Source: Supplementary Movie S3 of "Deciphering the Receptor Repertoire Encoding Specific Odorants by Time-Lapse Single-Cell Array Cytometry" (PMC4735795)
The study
The authors load cells dissociated from the olfactory epithelium of 3- to 5-week-old C57BL/6J mice into a chip of tiny wells, perfuse odorants over them, film calcium in each cell, and pick out single cells to find which olfactory receptor gene each expresses.

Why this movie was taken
It follows one olfactory sensory neuron (ID HG 28-24) in its well during exposure to 3 mM pyridine. Cells carry the calcium indicator Fluo4 (grey, brighter when calcium rises). Wells are 10 µm wide, 30 µm centre to centre; there is no scale bar. Other cells are also in view; no label says which is HG 28-24. In the general protocol, Ringer solution flows for 5 min, odorant is given for 10 s, then Ringer for at least 5 min, and finally 100 mM KCl for 10 s; whether all steps are included here is not stated. Images were taken every 10 s. The printed clock runs from 00:00:00 to about 00:34:30, apparently h:min:s.

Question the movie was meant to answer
Does the fluorescence of each cell change over the recording, and if so, when and how?

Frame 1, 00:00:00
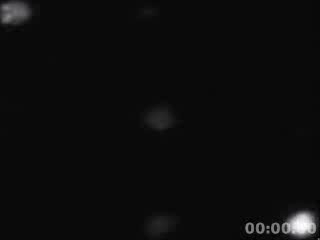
Each well can hold a cell dissociated from mouse olfactory epithelium, so every neuron here is cut off from its tissue and reports for itself. A mature olfactory sensory neuron typically expresses a single odorant receptor gene. From other work, an odorant that fits the receptor activates Golf and adenylyl cyclase III, and the resulting cAMP opens cyclic nucleotide-gated channels. Calcium enters, opens chloride channels that deepen the depolarization, and voltage-gated channels admit more into the soma, where Fluo4 brightens. Pumps and exchangers then restore rest. Pyridine therefore tests whether a cell's receptor recognises it; high KCl, if included, bypasses the receptor and tests whether the cell is excitable.

At the start, the cell midway between the others, probably HG 28-24, is only faintly fluorescent, consistent with low resting calcium and room for a rise. Two neighbours in line with it are similarly dim or barely detectable. Two outlying cells are already bright, one intensely and one patchily, before any response could be judged. They may have high calcium from dissociation damage, or simply more dye or uneven dye uptake; Fluo4 intensity alone cannot separate these. Each cell must therefore be compared with its own baseline.

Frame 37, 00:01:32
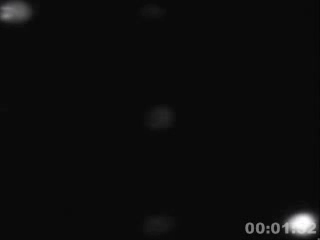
The neurons hold their resting calcium or settle a little lower: none brightens over these 92 s, and the central cell loses about a third of its Fluo4 signal, fastest at the start, as does the dim neighbour in the brightest cell's row. If the general protocol applies, only Ringer is flowing, so no odorant is driving the receptor. At rest the cyclic nucleotide-gated channels would be mostly shut, with pumps and exchangers balancing any calcium leak. Bleaching alone fits poorly, because the two bright cells under the same light barely fade; the dim cells are probably clearing calcium left over from handling or leaking dye, although a display offset may exaggerate their relative loss.

The two outlying cells stay bright without a transient, so their signal is a sustained state rather than a brief spontaneous discharge caught at the start. The patchy one keeps its brighter spots, which fits dye held in compartments. The core of the brightest is near the display's ceiling, so a further rise there could go unseen. The central cell's quiet, falling baseline should make a later rise easier to recognise.

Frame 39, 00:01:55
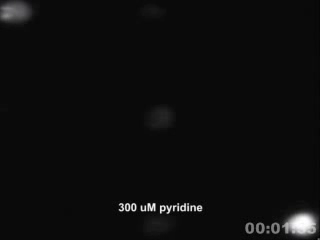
The cells are now being offered pyridine, with an on-screen caption marking 300 µM, but they have had no chance to answer: the picture of the cells beneath the new caption is the same one shown just before it, so it cannot yet report a response. The odorant has to be carried into the wells and diffuse to the cell before any receptor can bind it, cAMP must then build up, and a new picture arrives only about every 18 s by the printed clock. The central neuron therefore enters this dose from its low resting Fluo4 level. If no rise follows, this dose may be too low to activate enough receptors to open the cyclic nucleotide-gated channels, or the receptor may not recognise pyridine.

The caption corrects my reliance on the general protocol: the odorant arrives before 5 min, and at a tenth of the stated 3 mM. The authors are probably stepping up the concentration, which would test each receptor's sensitivity as well as its recognition of pyridine.

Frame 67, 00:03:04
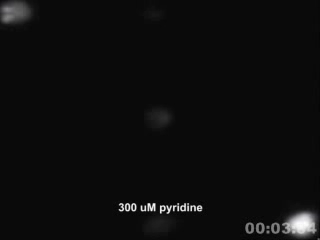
The central neuron is not answering 300 µM pyridine: over the 69 s since the caption appeared its Fluo4 signal stays at the same low level, within a few per cent, and its two dim neighbours also stay near baseline. A delayed rise is now less likely. In other work, dissociated olfactory neurons usually respond within seconds to tens of seconds of the odorant arriving, and somatic calcium takes tens of seconds or more to recover. Probably too few receptors, if any, are activated to open enough cyclic nucleotide-gated channels, either because the dose is below threshold or because the receptor does not recognise pyridine. A higher dose could separate these.

The two bright cells show no transient either. The brightest fluctuates a little in both directions as its outline shifts, which fits a cell settling in its well better than odorant-driven calcium entry.

With a new picture only about every 18 s by the clock, a very brief transient could be missed.

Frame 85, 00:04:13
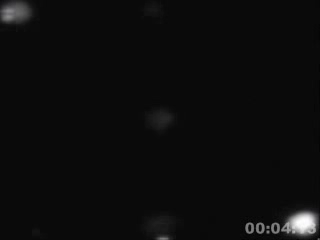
The central neuron stays at rest as the 300 µM caption ends by 00:03:27: its faint Fluo4 signal shows no rise, early or delayed, through 00:04:13. The dim neighbours and the patchy cell also lack a transient. The lower dose has therefore produced no detectable calcium entry, which fits either a receptor that does not recognise pyridine or one needing more of it. Excitability is still untested.

An intensely fluorescent body appears beside the patchy cell around 00:03:50 and is gone by 00:04:13, when a smaller bright spot lies beyond the dim neighbour. These are probably loose, dye-filled cells or fragments carried by the perfusion, since resident cells do not brighten with them; they should not be counted as odorant responses.

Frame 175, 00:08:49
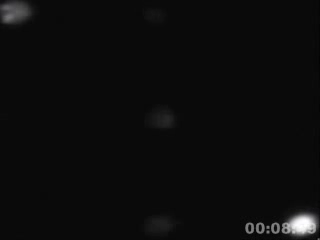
The neurons remain near rest through 00:08:49, more than five minutes after the 300 µM caption ended. The central neuron stays faint and fades by about a tenth. A late response to the lower dose is now very unlikely, although a transient shorter than the roughly 18 s between pictures could be missed. No new odorant caption appears, so this is probably the Ringer wash, giving the receptor and its cAMP pathway time to clear before another dose.

The dim neighbour in the brightest cell's row shows a small rise of about 40%, from about 00:06:08 to 00:07:17, and then returns to its former level. It is minor and unshared, so a little spontaneous calcium entry or a turn in the well is likelier than late odorant action. The other dim neighbour stays barely detectable.

The patchy cell dims by about a tenth but keeps its brighter spots, which fits slow bleaching or dye loss with some Fluo4 held in compartments. The brightest cell stays intense, with only a change in outline, probably from the cell settling or shifting in its well. The small bright spot beyond the dim neighbour is gone by 00:04:36, supporting loose material rather than a responding cell.

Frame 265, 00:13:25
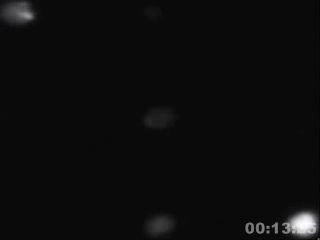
The dim neighbour in the brightest cell's row undergoes an abrupt, then fluctuating calcium rise without any captioned odorant. It is still dim in the picture at 00:09:12 that catches a small bright body passing right beside it and a larger one nearby; in the next picture, about 18 s later, the bodies are gone and its whole soma is nearly three times brighter. It peaks at nearly four times its quiet level at 00:10:21, dips and partly recovers, falls close to its starting level by 00:12:39 and is up again at 00:13:25. So sharp an onset fits calcium entry better than a slow leak. The timing suggests that the passing material touched the cell or released something onto it, for instance ATP, which can act on P2X and P2Y receptors in olfactory epithelium [PMC6477478]. A single coincidence cannot establish that, and spontaneous activity could also give repeated rises. A delayed answer to 300 µM pyridine is unlikely so long after that caption ended. The cell's outline also changes, so some turning could add to the signal.

The central neuron does not share this rise: it brightens by only about a quarter, later, from about 00:11:53, as its outline changes. The other dim neighbour shows no matching rise. This argues against a stimulus or lighting change common to all, and the central neuron is still ready for a higher dose.

In the patchy cell, the brightest spot ends up on the opposite side, probably because the cell rotated or a dye-filled compartment moved, rather than from calcium entry throughout the cell.

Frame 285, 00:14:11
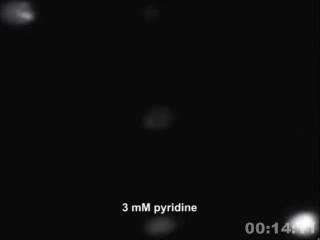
The neurons are now being offered ten times more pyridine, as the 3 mM caption appears within the 00:14:11 clock reading, but none has raised its calcium in answer yet. The central neuron enters this dose at rest, its Fluo4 signal as faint as before, so any rise should stand out. This is only the onset, and the cells' picture was already up before the caption: pyridine must still reach the wells, and cAMP must build up before enough channels open. The step from 300 µM to 3 mM supports my earlier guess of an increasing dose series. If the receptor binds pyridine weakly, the higher dose could occupy enough receptors to cross threshold.

The neighbour that brightened earlier without odorant is still fluctuating: it dims a little at 00:13:48 and is raised again just before the caption, at roughly two and a half times its quiet level. Its calcium handling has not settled, so its baseline is less secure and a fall or rise in it now could not be credited to pyridine. The other cells show no transient. Such a high dose could also act without a specific receptor; a rise in one cell alone would argue against a general effect.

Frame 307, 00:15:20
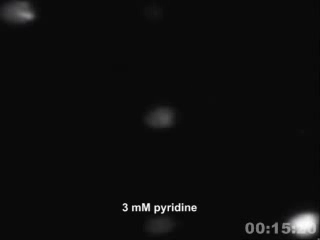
The central neuron is answering 3 mM pyridine: calcium enters its soma and is already being cleared. Its Fluo4 signal is well above baseline by 00:14:34, then falls through 00:14:57 to a level still above rest by 00:15:20. Such a rapid rise fits a receptor driving cAMP, opening of cyclic nucleotide-gated channels and then voltage-gated entry. The decline begins with the caption still on, so it could reflect adaptation, for example calcium-calmodulin desensitising those channels, or extrusion after a brief odorant pulse.

A slight late rebrightening, mostly on one side, may be renewed calcium entry or the cell shifting.

The two dim neighbours and both bright cells do not join in, which argues against a general effect of the high dose. The silence at 300 µM now looks more like a subthreshold dose than a receptor that cannot recognise pyridine, and this is very probably HG 28-24.

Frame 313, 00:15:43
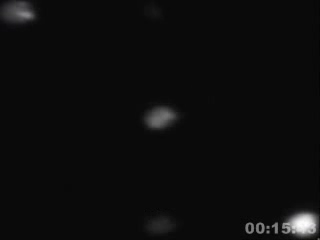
The central neuron is taking up calcium a second time: its Fluo4 signal rises clearly between 00:15:20 and 00:15:43, even though the 3 mM caption has now gone. The whole soma brightens, so the slight late rebrightening I noted was probably the start of renewed calcium entry, and the earlier decline was not a steady return to rest. Its outline also changes, so some turning in the well may add to the signal.

Pyridine lingering in the well could keep cAMP high enough to reopen cyclic nucleotide-gated channels once they recover from desensitisation, driving another round of firing and voltage-gated entry. Repeated calcium rises are known in some olfactory neurons. Release from internal stores, or a mechanical effect of the change in flow, could also contribute.

The dim neighbours and both bright cells stay close to their previous levels, so a flow or washout effect common to all cells is less likely. The response remains confined to this neuron.

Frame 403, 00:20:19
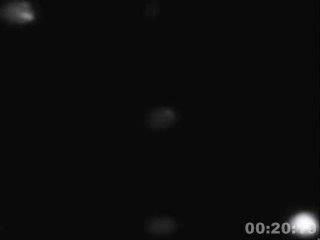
The central neuron's second calcium rise comes in waves before it is cleared. Its Fluo4 signal peaks at nearly five times baseline at 00:16:06, dips to about three and a half times by 00:16:52, peaks again above four times at 00:17:15, then falls from 00:17:38, is close to its pre-odorant level by 00:19:33 and stays there at 00:20:19. With the first rise at 00:14:34, the peaks are about 70 to 90 s apart. Repeated entry, separated by partial removal, fits this better than a steady balance: with pyridine lingering, calcium-dependent feedback could shut the cyclic nucleotide-gated channels and let them recover in cycles. Cycles of store release and refilling could do the same, and small turns of the cell may add to the dips. As pyridine washes out and cAMP falls, entry probably stops. Sodium-calcium exchange (NCKX4 is implicated in ending olfactory responses [PMC7949085]), membrane pumps and uptake into stores would then restore rest.

The recovery argues against irreversible calcium overload. Dye loss could also dim the cell, but settling near the old baseline favours calcium clearance; a later KCl rise would support that. One edge stays slightly brighter, perhaps compartmentalised dye or residual local calcium.

The other cells show no matching rises and falls, so the whole response belongs to this neuron.

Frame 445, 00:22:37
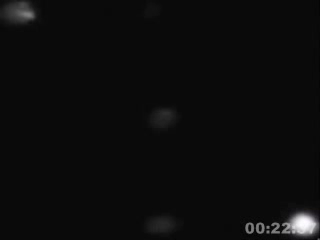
The central neuron stays at rest after its pyridine response, with no further calcium wave through 00:22:37. Its Fluo4 signal stays within about a fifth of the pre-odorant level, so the return to baseline is stable and not just another dip between waves. With no caption showing, this is probably the Ringer wash. Pyridine and cAMP would by now be too low to hold the channels open, leaving pumps and exchangers to balance any leak.

The neuron's slightly brighter edge shifts along the soma and is nearly even with the rest by 00:22:37, without the whole cell brightening. That fits the cell turning in its well or a dye-filled compartment moving, and makes the residual local calcium I suggested less likely.

The two dim neighbours and both bright cells show no transient. Whether the silent neighbours lack a matching receptor or are simply not excitable is still untested; high KCl, if given, could help to tell.

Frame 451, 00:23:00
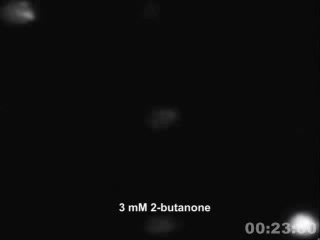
The neurons are now being offered a second odorant, 3 mM 2-butanone, and none has raised its calcium yet. The central neuron meets it at rest, its Fluo4 signal as faint as in the wash. One side of the soma looks slightly brighter, but the rest does not rise with it, so this is more likely the cell turning than calcium entry. As with pyridine, the odorant must still reach the receptor and cAMP must build up, so this is only the onset.

The switch tests selectivity: 2-butanone is a small ketone, chemically unlike pyridine's nitrogen-containing ring, given at the same concentration. If the central neuron stays silent, a nonspecific effect of millimolar odorant becomes a weaker explanation for its pyridine response, although lasting desensitisation or rundown would have to be excluded. The dim neighbours and both bright cells are also unchanged, but a different receptor in one of them could still answer.

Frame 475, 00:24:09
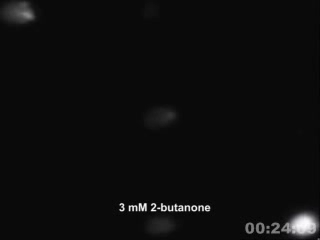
The central neuron is not answering 2-butanone: 69 s after the caption appeared, its soma is as faint as in the wash. With 3 mM pyridine, the same cell had raised its calcium within about 23 s of the caption, so if delivery is similar, a response should have shown by now. Its receptor probably does not bind 2-butanone well enough to drive the cAMP needed to open cyclic nucleotide-gated channels. This makes a general effect of millimolar odorant a weaker explanation for the pyridine response. Desensitisation or rundown after that long response remains possible, and a repeat of pyridine or a KCl pulse would help to test it.

A small brighter spot stands out at one end of the soma while the rest stays dim or fades slightly. That fits dye in a compartment, or the cell turning, better than calcium entry through the membrane, which should spread through the soma.

The dim neighbours and both bright cells show no transient, so no visible cell has detectably responded to this ketone.

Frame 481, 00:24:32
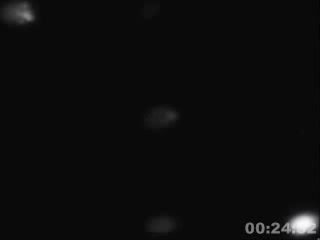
The central neuron stays at rest as the 2-butanone caption goes off: its Fluo4 signal at 00:24:32 is as faint as at 00:24:09, with the same slightly brighter spot at one end and no rise through the soma. The caption lasted about as long as the one for 3 mM pyridine, so a shorter exposure is unlikely to explain the silence. The missing early rise fits a receptor that 2-butanone barely activates, leaving too little cAMP to open the cyclic nucleotide-gated channels.

With pyridine, however, this cell's larger, second calcium rise developed around the time its caption ended, so the next minute or so of washout still matters before calling a complete non-response. Rundown of the transduction pathway also remains possible.

The dim neighbours and both bright cells show no transient, so the change of solution has not itself disturbed calcium in any of them.

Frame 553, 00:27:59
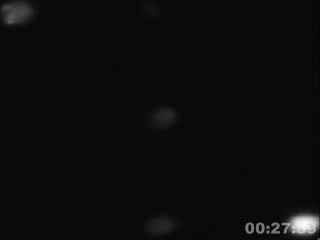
The central neuron stays at rest through the 2-butanone washout, with no delayed calcium rise up to 00:27:59, about three and a half minutes after the caption ended. After pyridine, its second, larger rise was already clear around the time the caption went off and lasted at least a minute and a half, so a comparable response should have shown here. This cell therefore gives no detectable answer to 3 mM 2-butanone, which fits a receptor selective for pyridine over this ketone. Rundown of the transduction pathway remains possible until the cell is shown to respond again.

The brighter spot at one end of its soma blends into a more even, compact outline by about 00:26:04, without the whole cell brightening, so the cell probably turned in its well. The patchy cell's bright spots move to its opposite side by 00:26:50, again more like rotation or compartment movement than calcium entry. The two dim neighbours and the brightest cell show no transient.

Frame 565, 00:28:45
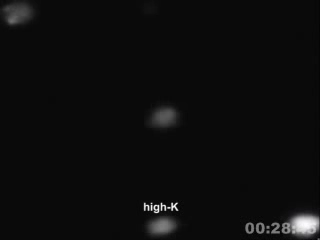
The central neuron and the dim neighbour in the brightest cell's row are taking up calcium as high potassium reaches them. Raised external potassium depolarizes the membrane directly, which probably opens voltage-gated calcium channels without any receptor or cAMP. The neighbour brightens first, within the 00:28:22 clock reading, and the central soma follows by 00:28:45. The lag could reflect delivery to each well or a difference in excitability.

The neighbour is therefore probably a viable, excitable cell, so its silence to both odorants more likely means an unmatched receptor or impaired transduction than an inability to raise calcium. The central neuron can still raise calcium after ignoring 2-butanone, ruling out general loss of excitability or dye. I earlier suggested that KCl would help test rundown, but it skips the receptor and cAMP steps, so desensitisation there remains possible.

The other dim neighbour and the patchy cell do not brighten so far, perhaps being non-neuronal or damaged. The brightest cell's core is near the display's ceiling, but its dimmer flank does not brighten either; it may be a damaged cell whose Fluo4 is already saturated with calcium.

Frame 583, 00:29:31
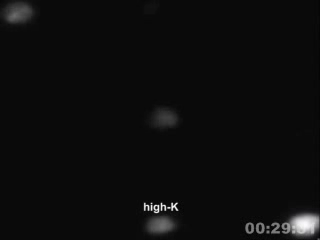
The central neuron's potassium-driven calcium rise peaks and is already being cleared. Its soma is brightest within the 00:29:08 clock reading, at nearly four times baseline, then loses most of that rise by the 00:29:31 reading, with the high-K caption still on. Voltage-gated calcium channels have probably inactivated under sustained depolarization, or the potassium pulse has already passed, leaving pumps, exchangers and stores to remove calcium.

This fast fall bears on the pyridine response: a cell that can clear calcium within tens of seconds was probably not holding its minutes-long, wavering pyridine signal through slow removal alone. Continued entry or store release is likelier, although the two calcium loads may differ.

The neighbour in the brightest cell's row dims only slightly, so it probably clears calcium more slowly or still sees high potassium, in line with its earlier incomplete recovery. The other dim neighbour remains barely detectable. The patchy cell's signal becomes more even without a clear overall rise, more like turning or dye movement than depolarization-driven entry.

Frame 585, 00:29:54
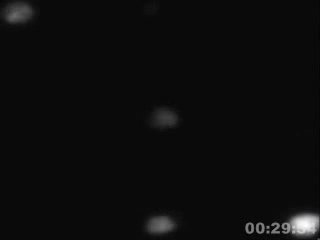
The high-potassium caption goes off at 00:29:54, but the cells' picture is still the one shown at the end of the 00:29:31 reading, so nothing new can be read about their calcium at this instant. In that picture the central neuron is well below its peak yet clearly above rest, and the neighbour in the brightest cell's row is still strongly raised. Both have calcium left to remove as Ringer replaces the potassium.

What follows should help to separate two explanations for the neighbour's lag. If potassium is only lingering in its well, its signal should drop soon after the wash; if it extrudes calcium weakly, the signal should persist long after the membrane has repolarized.

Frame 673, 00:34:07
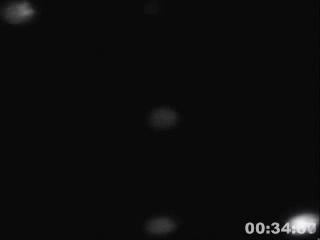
Both potassium-responsive neurons are returning toward rest, each at its own pace. The central neuron loses most of its remaining Fluo4 elevation by 00:30:17, rebrightens slightly at 00:30:40, and then declines slowly. It nears its pre-potassium level at 00:33:44 but is again about a third above it at 00:34:07. Its membrane has probably repolarized in Ringer, closing voltage-gated calcium channels while pumps, exchangers and stores finish the clearance. The small residue could be slow release from mitochondria or other stores, or a rounder, turned cell showing more of its dye.

The neighbour in the brightest cell's row dims gradually and is still falling at 00:34:07, at about one and a half times its earlier level. It takes roughly two and a half minutes from its peak to lose half its rise, against under a minute for the central neuron. Ten other olfactory neurons in this study's high-potassium movie lose half within two to four pictures, against about eight for this cell, so it is the unusual one. Weaker extrusion, a larger load or slower potassium washout could explain this; bleaching may add a little. The fall in both argues against lasting calcium overload.

The patchy cell's spots keep shifting, with brief changes of about a quarter in its total signal that come and go as the spots move, so more likely rotation than calcium entry. The other dim neighbour stays barely detectable, and the brightest cell shows no clear change.

Over the recording, only the central neuron responded to pyridine, at 3 mM but not detectably at 300 µM. Without a repeat pyridine dose, its apparent selectivity over 2-butanone remains provisional.

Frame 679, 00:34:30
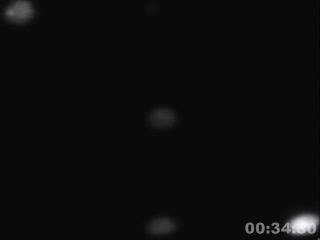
The neurons end the recording close to rest, with no new calcium rise in the last 23 s. The central neuron holds steady, still about a third above its faint level before potassium, so a small residue of calcium, or a turned cell showing more dye, remains. The neighbour in the brightest cell's row dims little, if at all, so its slow clearance may be levelling off, though this interval is too short to tell.

The patchy cell's bright spot jumps from one side to the other within the 00:34:30 clock reading while the rest becomes more even, without a clear whole-cell rise. A loosely held cell turning in its well would do this, carrying a dye-filled compartment with it. A separate local calcium signal at each site is possible but less likely, since similar shifts occurred earlier without any stimulus.

The other dim neighbour stays barely detectable, and the brightest cell is unchanged.

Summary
Each cell sits isolated in a well, so its Fluo4 signal reports its own calcium. From other work, a matched odorant acts through the receptor, Golf and adenylyl cyclase III to raise cAMP, opening channels that admit calcium. High potassium depolarizes the membrane without the receptor.

The central neuron, very probably HG 28-24, showed no rise with 300 µM pyridine (caption at 00:01:55, gone by 00:03:27). With 3 mM pyridine (from 00:14:11) it rose about 3.4-fold by 00:14:34, partly fell by 00:15:20, then rose again by 00:15:43. This larger second rise came in waves, peaking at nearly five times baseline at 00:16:06 and above four times at 00:17:15, and was near baseline by 00:19:33. It did not detectably answer 3 mM 2-butanone (from 00:23:00). High potassium raised its calcium by 00:28:45; the signal peaked around 00:29:08 at nearly four times baseline and was mostly cleared by 00:30:17, leaving a small residue.

One dim neighbour showed no rise to either odorant but answered potassium, recovering slowly. The other dim neighbour and the two bright cells showed no clear stimulus-linked response.

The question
The movie answers this clearly for the central neuron and partly for the others. The central neuron's fluorescence first settles by about a third, then changes twice: a multi-peaked rise during and after 3 mM pyridine (00:14:34 to about 00:19:33), and a rise to high potassium (from 00:28:45, mostly over by 00:30:17, still about a third above baseline at 00:34:30). The frames at 00:08:49, 00:20:19 and 00:27:59 show it faint between stimuli. One dim neighbour rises abruptly without odorant after 00:09:12, peaks at 00:10:21 and fluctuates until about the second pyridine dose; it rises to potassium within the 00:28:22 reading and is still about one and a half times its earlier level at 00:34:30. The other stays barely detectable. The patchy cell dims overall and its spots move. The brightest cell's core is near the display's ceiling, but its dimmer flank shows no rise to pyridine or potassium. Pyridine selectivity remains provisional because the dose was not repeated. Times follow the printed clock, by which pictures are about 18 s apart; if they were really taken every 10 s, all durations are roughly half as long.

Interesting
The central neuron's pyridine response has repeated peaks 70 to 90 s apart by the clock, most of them outlasting the caption. It could reflect cycles of channel desensitisation and recovery while odorant lingers, or calcium release from stores. I am confident of the two main phases, fairly confident of the later wave, and unsure of the cause. Repeated pulses with a flow tracer, store depletion, or blocking adenylyl cyclase after the first peak could separate these.

The dim neighbour's unprompted rise begins in the picture right after bright loose bodies pass beside it. Contact, or a released signal such as ATP, may have triggered it; coincidence with spontaneous activity is also possible. I am confident of the rise but have low confidence in its cause. Puffing Ringer, ATP or cell debris onto single wells, with and without purinergic blockers, would test this.

The same neighbour loses half its potassium-driven rise in about eight pictures, against two for the central neuron and two to four for ten neurons in the study's high-potassium movie. It may have weaker calcium extrusion, be less mature, or sit in a slowly washed well. Confidence is good that its signal decays slowly and low for why. A ratiometric dye, repeated potassium pulses with a flow tracer and maturity-marker transcripts (OMP, GAP43) would help.

The patchy cell's bright spots move repeatedly without a lasting whole-cell rise. Rotation of a cell with compartmentalised dye is likeliest; local calcium signals are possible. A calcium-insensitive dye, an organelle marker and faster imaging would distinguish them.

